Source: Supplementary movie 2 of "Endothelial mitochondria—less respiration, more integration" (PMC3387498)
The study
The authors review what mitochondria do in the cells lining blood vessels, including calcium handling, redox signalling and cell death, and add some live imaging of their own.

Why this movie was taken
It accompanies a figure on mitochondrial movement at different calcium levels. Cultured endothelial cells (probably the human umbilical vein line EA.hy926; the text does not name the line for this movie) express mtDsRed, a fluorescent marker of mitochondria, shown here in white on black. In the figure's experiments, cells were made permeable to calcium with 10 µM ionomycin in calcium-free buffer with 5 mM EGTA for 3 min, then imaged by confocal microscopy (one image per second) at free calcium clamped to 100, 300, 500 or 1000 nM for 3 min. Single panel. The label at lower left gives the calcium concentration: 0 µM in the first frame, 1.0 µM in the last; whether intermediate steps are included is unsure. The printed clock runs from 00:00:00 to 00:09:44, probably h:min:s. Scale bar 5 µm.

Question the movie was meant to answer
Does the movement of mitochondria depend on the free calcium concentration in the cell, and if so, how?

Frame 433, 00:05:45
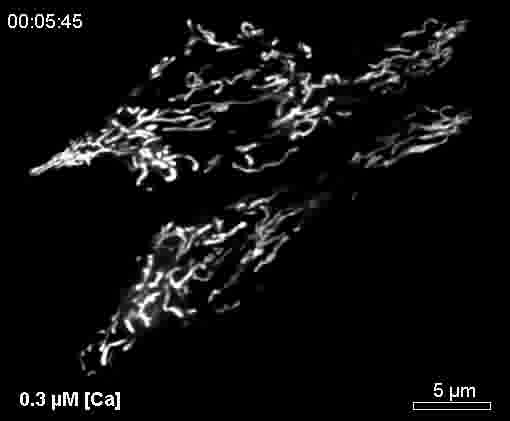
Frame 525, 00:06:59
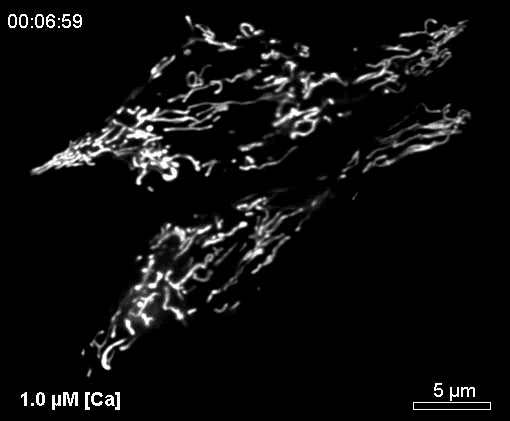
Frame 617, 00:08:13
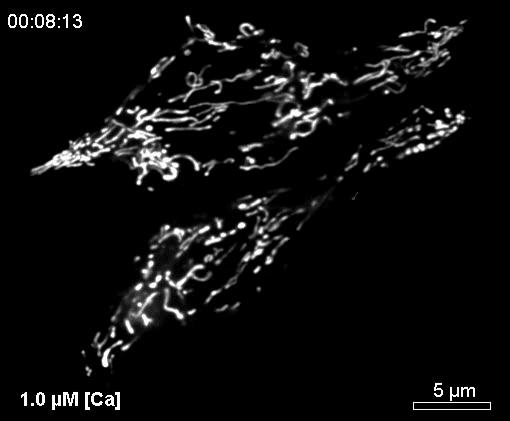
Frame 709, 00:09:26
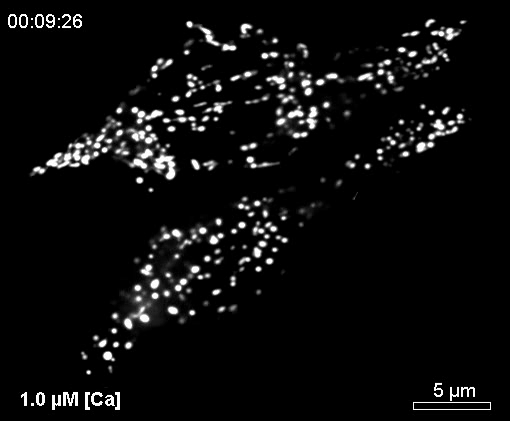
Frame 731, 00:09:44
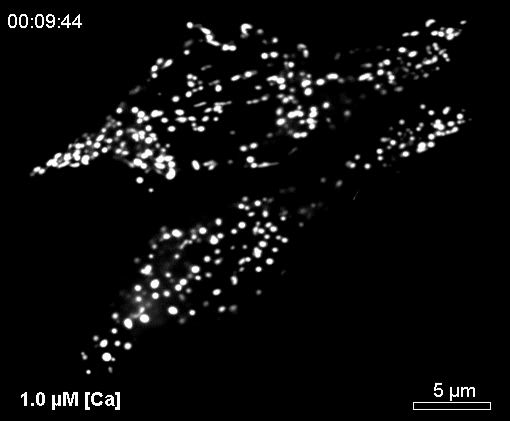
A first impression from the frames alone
Fragmentation spreads through each cell in order, starting at the neighbouring ends. Beading begins in the arm at about 08:00, reaches the strands at the arm side of the lower cell's body, and only later the branched mitochondrion deeper in the body. The upper cell starts at its far end next to that arm, and its central cluster begins last. The shared starting side could reflect a bath gradient, thin cytoplasm that loads calcium faster, or a propagating mitochondrial signal (permeability transition or ROS-induced ROS release is known in other cells). Against a simple wave, the thick hook at the lower cell's opposite tapering end also changes early, which favours a dependence on thin cell regions.

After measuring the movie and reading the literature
Mitochondria bead in order across two cells
About two minutes after the label switches to 1 µM calcium, mitochondria in two endothelial cells turn into beads in order: one cell starts about 15 seconds before the other, from one end, while in the other cell both ends bead about 12 seconds before the middle.

Tests that would settle the cause (reversed flow, calcium, potential or ROS dyes, cell thickness, a time control) cannot be run on this movie. The spatial order is real in 2 of 2 cells, but 'both ends before the centre' holds in only 1 of 2.

When the label changes to 1 µM calcium (360 s), mitochondria slow in both cells. About two minutes later tubules become beads. The lower cell's arm constricts at about 478 s and is beaded by frame 617; its body follows, the branched mitochondrion late; the upper cell's central cluster is among the last. A shape measure and a pixel-change measure give the same main sequence. The arm tip leads the lower mid-body by 14 s (CI 10-18). In the upper cell the end beside the arm leads the cluster by 13 s (8-18), and the opposite tip leads it by 11 s (6-16), with no difference between the two tips. So the first reader's order is right for the lower cell, and incomplete for the upper one, which does not start only beside its neighbour. Seven earlier windows do not show this order, and drift is negligible.

Several results weaken a general rule. In the lower cell distance from the ends has no effect, and the hook is not separable from the mid-body. Against spatially smooth random patterns, the upper end effect has p between 0.01 and 0.09 and the lower gradient between 0.06 and 0.32. The shape measure shows no significant clustering on small tiles. Model fits agree that the end effect is large in one cell and small in the other.

Cell identity explains onset better than one plane across both cells, which argues against a simple bath gradient; two simultaneous tips argue against a single wave. A front within the lower cell still fits. Motility arrest precedes beading by roughly 100 s everywhere and shows no matching order, but its intervals are too wide to prove that calcium arrived together. I infer cell-specific delay and locally different susceptibility to calcium overload. Tubule width does not predict onset; thin cytoplasm is untested. Phototoxicity may contribute.

The paper's text and all three figures do not report beading in this experiment; Fig. 2 plots only motility. Calcium-triggered pearling is known, and the nearest opened paper describes mostly peripheral, light-induced beading in fibroblasts. Ten searches found no onset map like this. With two cells and one event, I score it as a new case of a known kind.

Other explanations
1. Propagating mitochondrial signal, permeability transition or ROS-induced ROS release (about 25%): the lower cell fits a front from its arm as well as any other account (about 14 µm by the printed bar in about 12 s, roughly 1 µm/s). The upper cell would need two separate starts. Neither potential nor ROS was measured.
2. Phototoxicity as contributor (about 20%): red dye with confocal light beads mitochondria, mostly peripherally, in fibroblasts. No beading in the first 6 min here at 0 and 0.3 µM, but dose is cumulative and no time control without calcium exists.
3. Bath or perfusion gradient (10-15%): one plane fits worse than cell identity and the upper left tip leads the nearer cluster. Flow direction unknown.
4. Chance patch pattern in spatially correlated onset (10-20% for the tile-level end effect): smooth-field p 0.011-0.085.
5. Focus or display artefact (<5%): beads persist, no lateral drift, regions change at different times; a small axial shift cannot be excluded.
Shares overlap because several may contribute.

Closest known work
NEAREST OPENED: PMC11853634 (passages): pearl-necklace mitochondria under confocal red excitation in Drp1-knockdown fibroblasts, mostly peripheral, around the nucleus in severe cases. Same: beading with outer regions favoured. Differs: light-induced, fission blocked, no onset map. Left as new: timed onset in two calcium-loaded endothelial cells and its separation from motility arrest.
PMC13627768 (passages): review; calcium influx can trigger pearling within seconds without canonical fission machinery. No end-first order in passages read.
PMC4755738 (passages): ionomycin raises fission through actin and Drp1 in U2OS; no spatial order in passages read.
PMC5762872 (passages): CCCP turns tubules into globules in minutes without fission; order across the cell not in passages read.
PMC2813265 (passages): model and data on ROS-driven depolarization waves in heart cells; not shape.
PMC12956895 (not opened, abstract): genes for permeability transition under calcium overload.

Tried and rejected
First shape-index map failed to detect visible beading; replaced by a Hessian ratio that does. Tubule width, brightness, projected half-width: no significant relation with onset. Single plane over both cells: worse than cell identity. General 'ends first' rule: rejected for the lower cell. Claim that calcium arrives simultaneously everywhere: withdrawn, arrest intervals too wide. Small-tile Moran's I with shape measure: not significant. Control windows: pixel-change measure always yields an onset time, with scatter up to about 20 s, but not this order. Not possible here: reversed perfusion, potential, ROS or calcium dyes, no-calcium time control, cell thickness.

